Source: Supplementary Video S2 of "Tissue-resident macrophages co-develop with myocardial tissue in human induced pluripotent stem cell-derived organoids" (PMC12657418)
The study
The authors grow three-dimensional organoids from human induced pluripotent stem cells, steering them towards heart tissue by first activating and then inhibiting WNT signalling, and examine which cell types and tissues form. The main cell line is NHDF iPSC, reprogrammed from male juvenile skin fibroblasts; the line used for this movie is not stated separately.

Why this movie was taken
It is part of the description of the tissue inside the organoids. It is a series of bright-field recordings of three independent living organoids at day 21 of differentiation, shown one after another. No fluorescent marker or stain is described, so any colour should be that of the tissue itself. Thick regions look dark. No treatment is mentioned. Frame interval, playback speed and scale are not stated, and many frames are duplicates.

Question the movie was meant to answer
What can be seen inside living, unstained organoids, where is it, and does anything move?

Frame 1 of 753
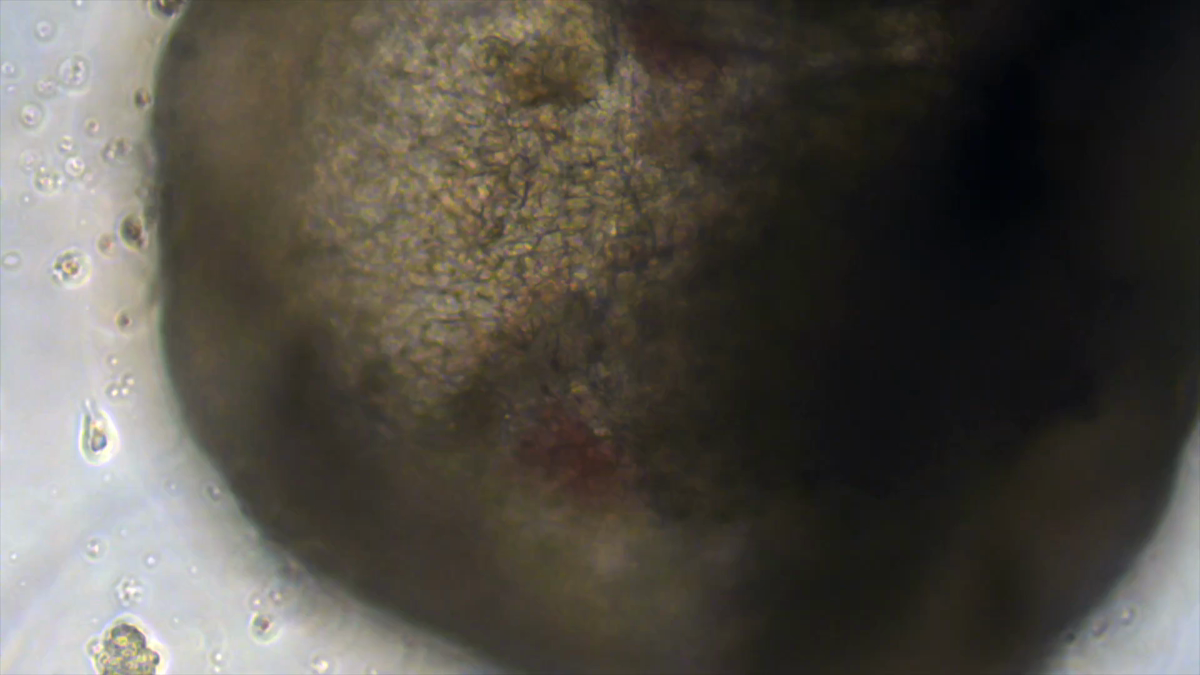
The system is a living day-21 organoid grown from human iPSCs. A WNT pulse pushes pluripotent cells toward mesendoderm, and later WNT inhibition favours cardiac mesoderm. In other heart-directed organoids this yields contracting cardiomyocytes, often with endothelium, stroma and foregut-like endoderm, since these lineages arise from neighbouring progenitors and signal to one another. Some mesodermal endothelium can also become hemogenic and release blood cells.

Here the organoid has a smooth, continuous outer margin and is clearly regionalised. One side transmits light and shows a fine mosaic of small, closely packed outlines, probably a thin cellular sheet or the wall over a less dense interior, while the other side is too thick to resolve. Within and beside the thin region, two diffuse patches are naturally reddish. Without a stain, haemoglobin in clustered erythroid cells is the most likely source, though colour alone does not prove it, and neither vessel walls nor individual blood cells can be made out. Rounded single cells and a small clump lie outside, probably shed or dying cells.

A single frame cannot show motion. The recording can test whether the tissue beats, and whether the pigmented material stays fixed, is shaken by contraction or moves independently inside a lumen.

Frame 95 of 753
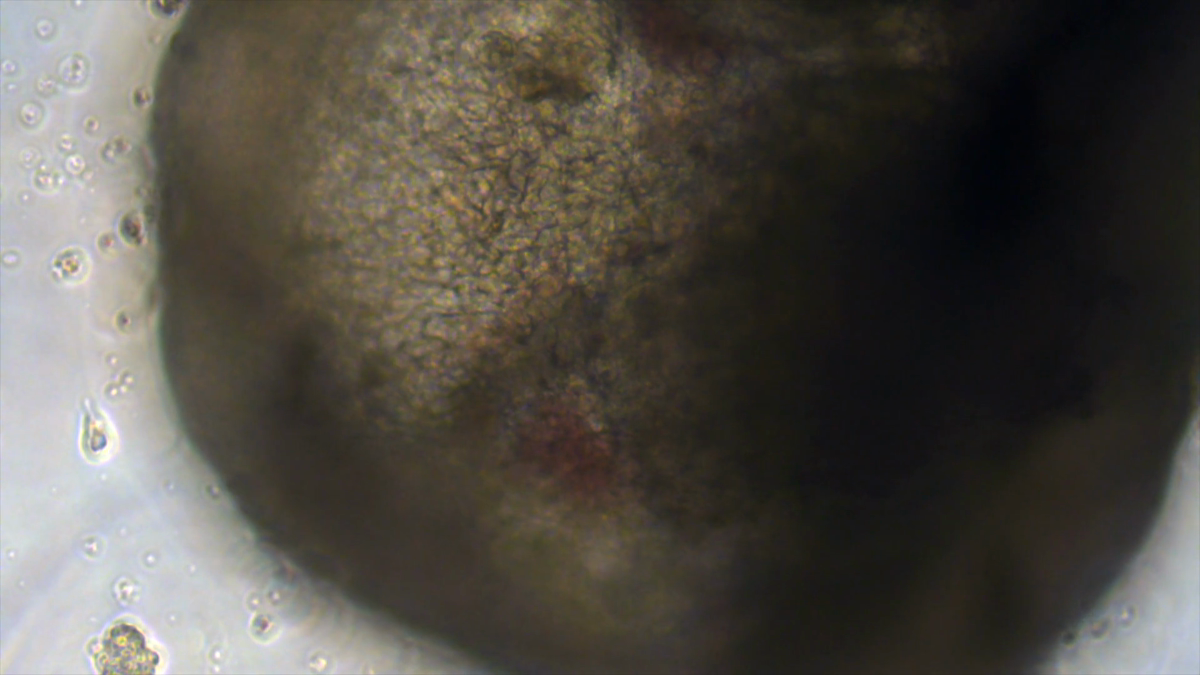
The organoid is beating. Two contractions begin in this interval, around frames 33 and 71, and frame 1 itself appears to have been caught in an earlier one. Each time the whole organoid rocks: both outer margins shift together, first toward the thick side and then toward the thin side, by just under one hundredth of its width, and then creep back to rest. The loose cells outside do not move, so this is neither stage drift nor vibration. A fast shift, a swing the other way and a slow return is what contracting cardiomyocytes pulling on elastic tissue would produce, although no muscle is labelled here. Contraction of similar heart-forming organoids begins around days 7 to 10 (PMC8192303), so beating at day 21 is expected.

The thin region with its fine outlines and both reddish patches travel with the tissue. The upper patch moves somewhat farther than the thin sheet beside it. By the current frame they are nearly back in place with the same grain, so the pigment is probably held in tissue or confined in pockets, which fits clustered erythroid cells. No bulk flow is visible at this magnification.

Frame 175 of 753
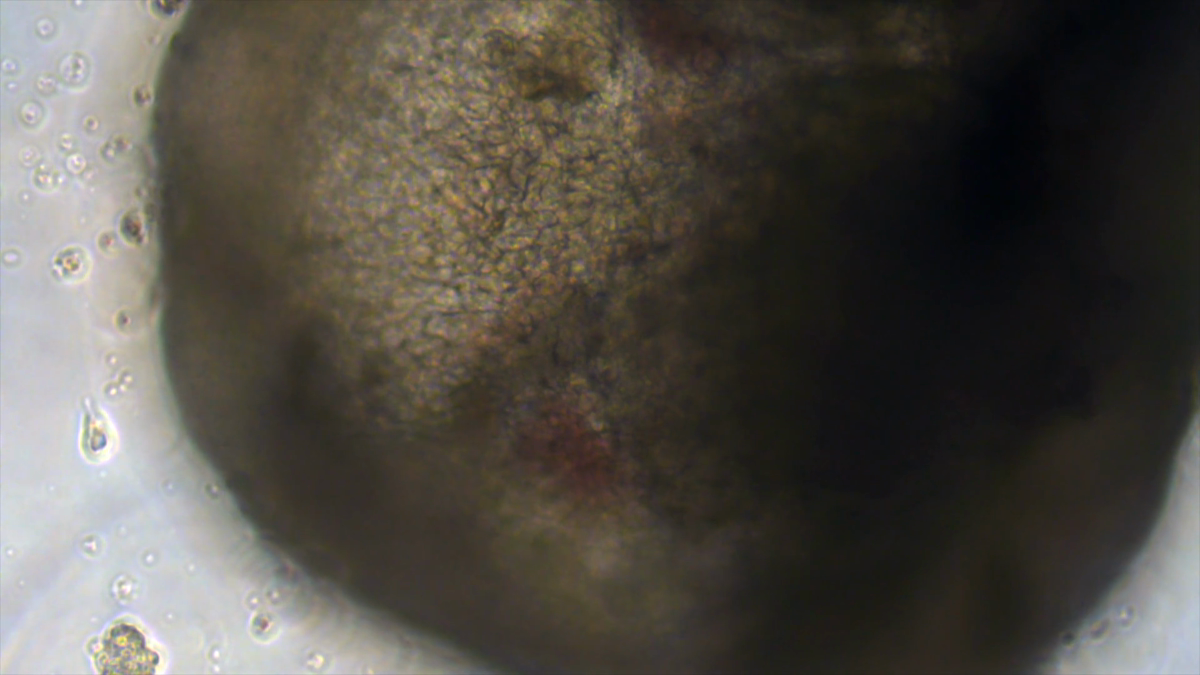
The organoid contracts twice more, beginning around frames 107 and 143, and relaxes after each. The contractions so far follow one another every 36 frames or so, a regular rhythm that strongly supports cardiomyocyte beating, although the rate in real time is unknown because the frame interval is not stated. Both margins again rock first toward the thick side and then toward the thin side while the loose cells outside stay put.

Every beat has the same shape: a quick shift, a swing past the resting position and a slow recovery followed by a quiet pause. Between beats the thin sheet returns to nearly the same pattern with the same neighbours, so its displacement is passive and elastic rather than cell migration.

Both reddish patches are carried along and come back with almost the same outline and grain. Their cells, possibly erythroid, are therefore held in pockets or embedded in tissue, and five beats have neither dispersed them nor produced a net flow that can be seen at this scale.

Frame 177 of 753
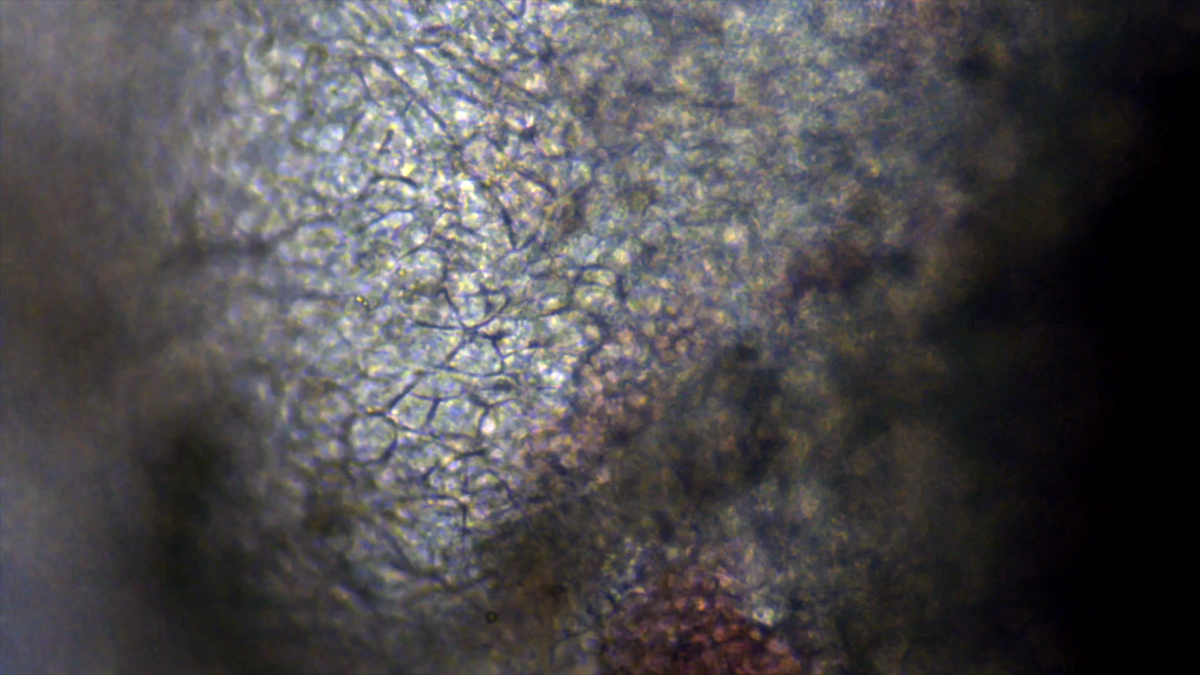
The change here is a cut, not something the organoid did. The new view is probably the same organoid at roughly twice the magnification, since the thin region, the dark spot beside it and the reddish areas keep the same relative layout. No movement can be inferred across the cut.

What it adds is cellular structure. The lower reddish patch now resolves into many small, rounded, closely packed cells, and similar, paler cells run in a broken band along the border between thin and thick tissue. The pigment therefore sits in discrete cells, and the earlier picture of just two diffuse patches was incomplete. This strengthens the case for haemoglobin-bearing erythroid cells, possibly from hemogenic endothelium, though no vessel wall or lumen is evident.

The thin region shows polygonal meshes bounded by dark lines, probably borders of flattened cells in a sheet, epithelial or mesothelial perhaps; an endothelial network is also possible. Whether the reddish cells move needs later frames.

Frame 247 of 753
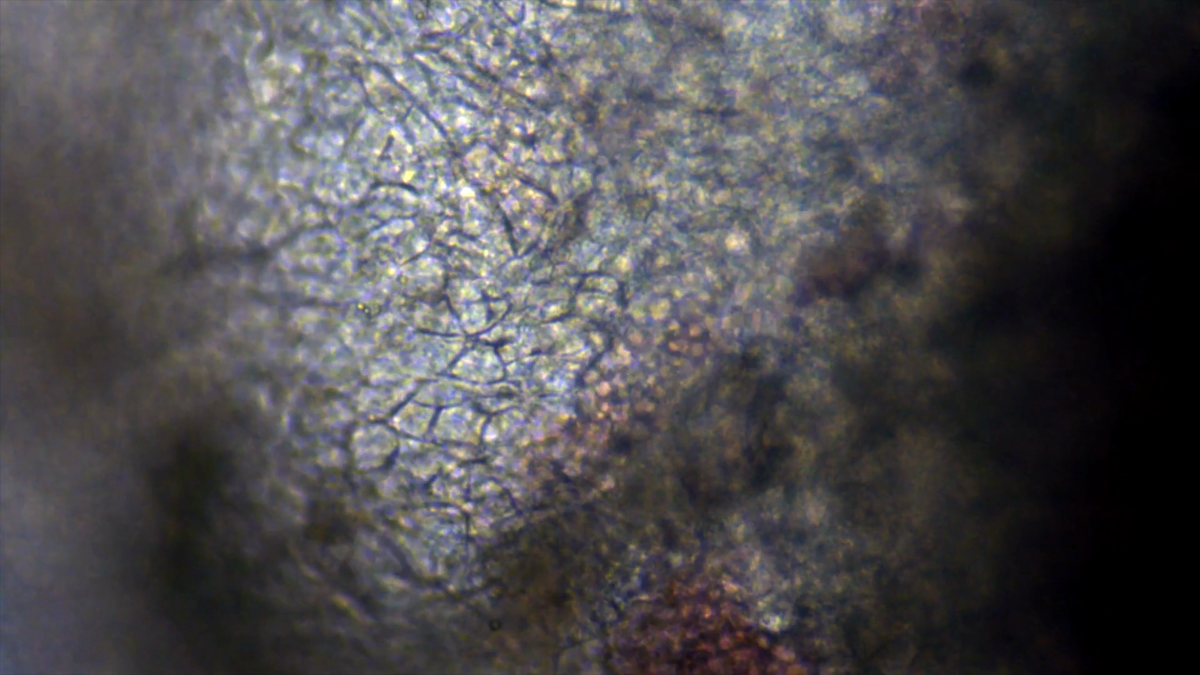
The same organoid keeps beating at the higher magnification. Contractions begin around frames 181 and 213, and a third is just starting in the current frame, so they follow one another about every 33 frames. In each, the thin sheet lurches toward the dense lower reddish patch by about half the width of one reddish cell, swings back past its resting place and then creeps home. The rhythm agrees with the one seen at lower magnification, which makes intermittent refocusing an unlikely cause. The flattened polygons and lost bright spot at the current frame fit tissue caught as it begins to move.

The small reddish cells of the border band and of the dense lower patch are carried along with the sheet. Their changing spacing and brightness mostly follow the phase of the beat: between beats the same cells lie in nearly the same places. The deeper reddish patch slides sideways about half a cell farther than the sheet during the recoil, then returns. These probably erythroid cells are therefore rocked by the surrounding tissue within confined places. No net directional flow is shown.

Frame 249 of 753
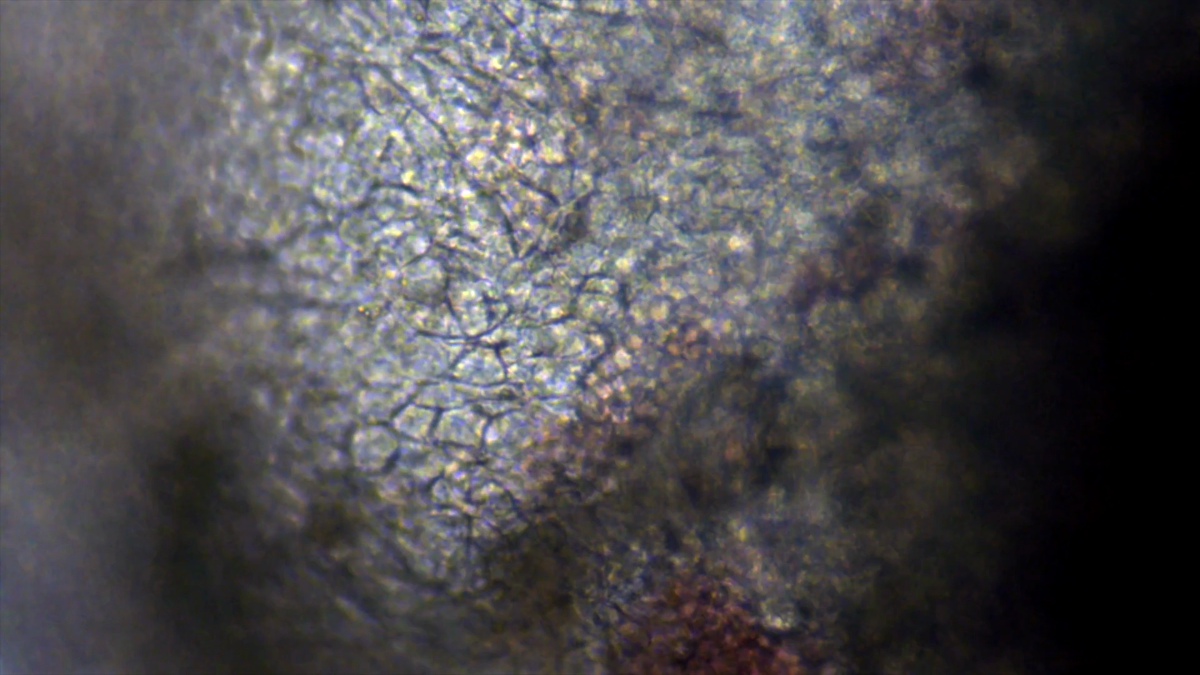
The organoid is in the rising phase of a contraction. The sheet and the band of small reddish cells move together in the same direction, each by only a fraction of a cell width, while the deeper reddish patch and the thick tissue shift a little more to the side. The changed spacing and brightness of the reddish cells, which makes single cells hard to match, comes with this shared movement and with layers moving by different amounts, so it does not show that the cells are loose or jostling on their own.

The lower, denser patch is carried along and its grain changes as it goes, as expected if it lies at another depth from the sheet. The deeper reddish patch changes most, which suggests that the tissue around it is pulled more strongly or in another direction, probably by contracting cardiomyocytes nearby. So short a step shows one phase of a beat, with no relaxation yet and no flow.

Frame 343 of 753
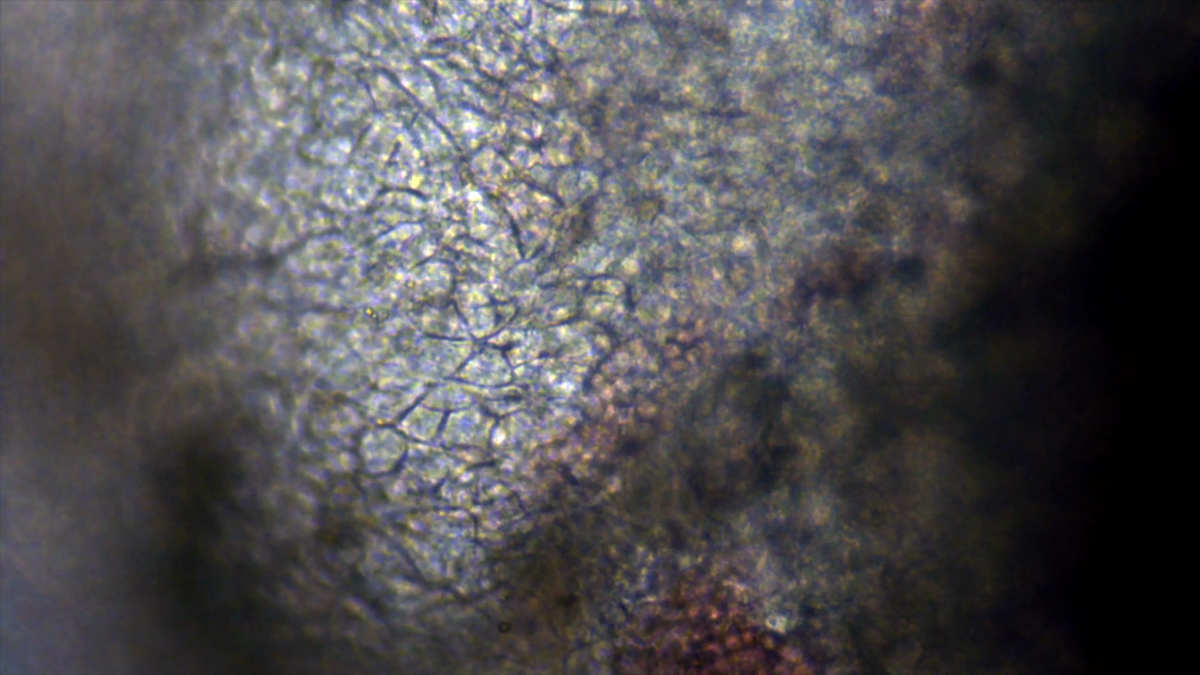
The thin sheet recoils from the contraction under way at the start of the interval, then two further full beats follow, beginning around frames 281 and 313. Each repeats the same sequence: a quick lurch toward the dense lower patch, a swing back past the resting place and a slow return. The interval between beats stays near 33 frames. After each, the polygons reopen, the bright spot is distinct again and the Y-shaped junctions keep their neighbours, so the sheet behaves as an elastic layer tugged by contracting cardiomyocytes. A slow drift of the whole view, less than one cell width, runs underneath the beats.

The rounded reddish cells of the border band go through the same excursion as the sheet and settle between beats in nearly the arrangement they had before. The dense lower patch does the same. The deeper reddish patch again swings sideways about half a cell farther than the sheet during recoil, breaking up and darkening as it goes, then regains its shape. These probably erythroid cells are therefore rocked by each beat and remain confined, with no net flow.

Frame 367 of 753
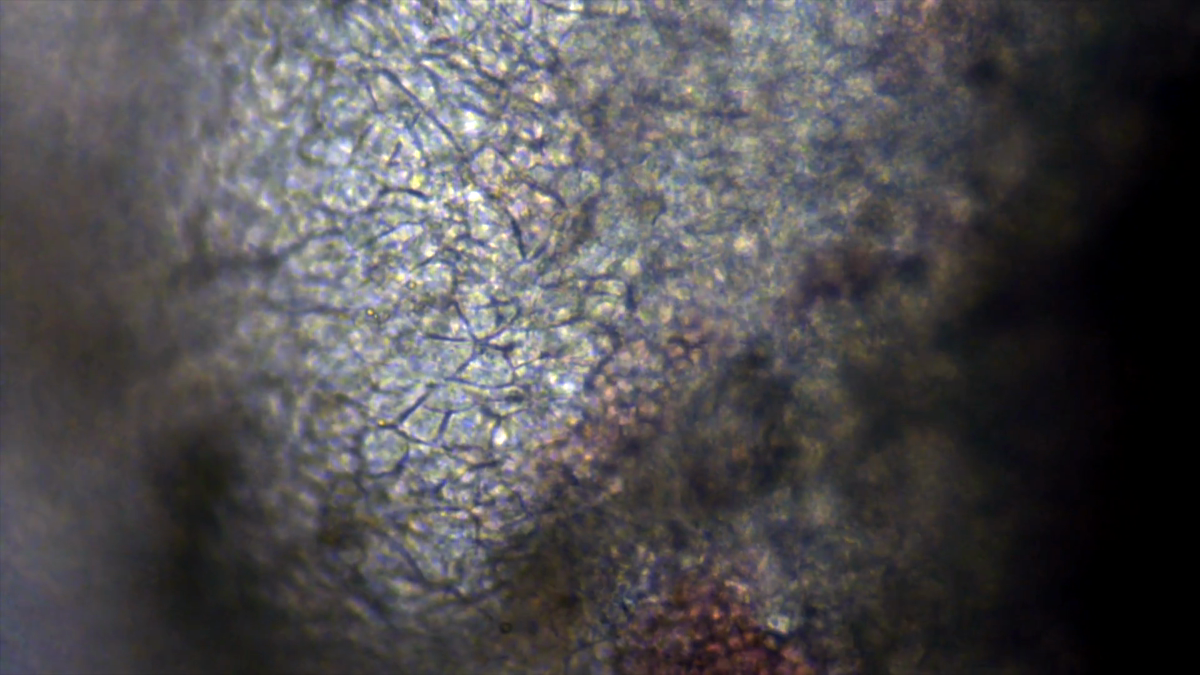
The organoid contracts once more, beginning around frame 345, on time with its earlier rhythm. The sheet shifts quickly, swings back beyond its resting place by about frame 357 and is nearly home by the current frame, with the same Y-shaped junctions and neighbours. This is the sixth contraction at this magnification, and their even spacing makes beating by cardiomyocytes far more likely than refocusing, even though no muscle can be seen in this view.

The small reddish cells in the border band and the dense lower patch make the same excursion and return to nearly the same arrangement. The deeper reddish patch loses definition, slides sideways about half a cell farther than the sheet and darkens again as the tissue settles. Each contraction therefore rocks probably erythroid cells back and forth with the tissue holding them, and somewhat more in the deeper patch. They gain no ground in any direction, so circulation is not shown.

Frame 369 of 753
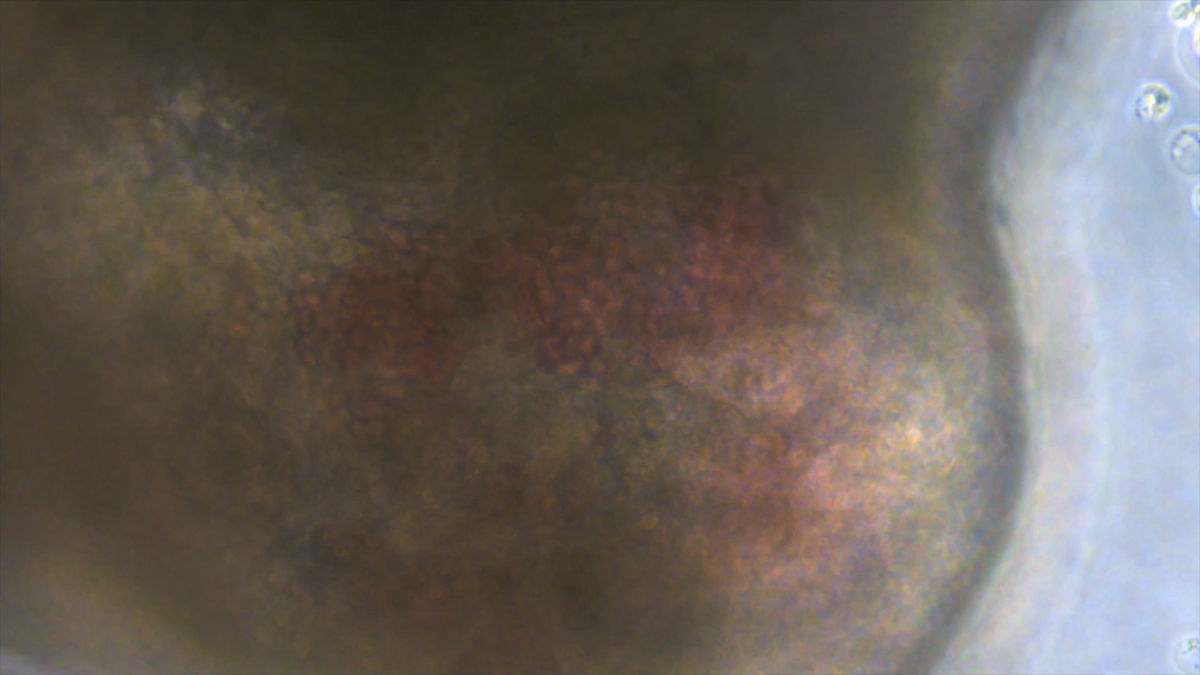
The recording cuts to another view, probably the second of the three independent organoids, so none of this change is movement. If so, this organoid has also formed reddish cells on its own, which makes them more likely a product of the differentiation than a peculiarity of the first one.

Here the reddish cells occupy a larger, irregular territory inside thick tissue. In its middle, many small, rounded, similar-sized cells lie packed together; toward the rounded bulge at the margin the colour becomes diffuse, probably because those cells lie out of focus. Discrete pigmented cells again fit haemoglobin-bearing erythroid cells, possibly from hemogenic endothelium. The patches partly join around paler tissue, which could mean connected spaces, but no endothelial wall or lumen is resolved.

The polygonal sheet of the first organoid is not evident here. A pale band outside the dark margin may be a thin outer layer or an optical halo. Later frames must show whether anything moves.

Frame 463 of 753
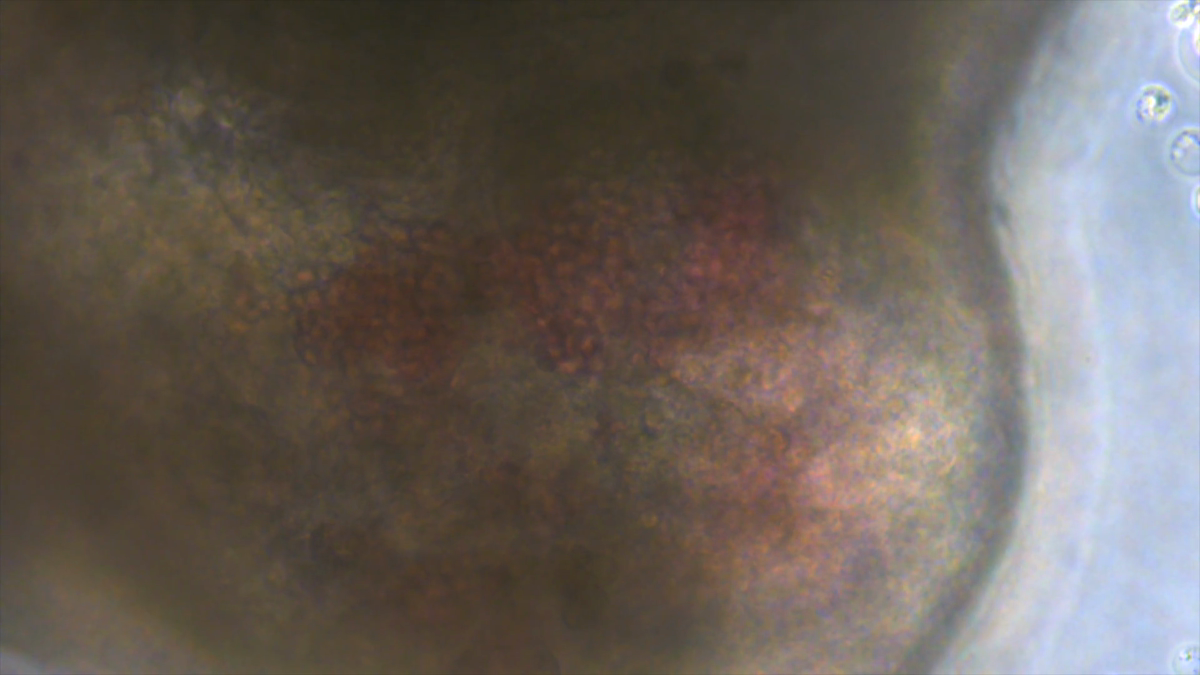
This organoid is beating. Three nearly identical contractions begin around frames 383, 413 and 442, about 29 frames apart. In each, the margin of the bulge pulls inward by about one reddish-cell width while the tissue behind it shifts by about two; its bright area dims and changes shape. The peak comes within a few frames; the tissue then swings slightly past its resting place, settles more slowly and pauses. The loose cells outside stay in place and sharp, which rules out stage movement or refocusing. Contracting cardiomyocytes, probably in the thick tissue, would pull on this compliant region, and elastic recoil would restore it. The rhythm is regular, but the rate in real time is unknown because the frame interval is not stated.

The packed reddish cells are carried up to about two cell widths toward the indented margin beside the bulge, then back through a small overshoot. Between beats they lie almost where they started. These probably erythroid cells therefore move with the tissue that confines them. No net flow is visible, so contraction here does not show circulation.

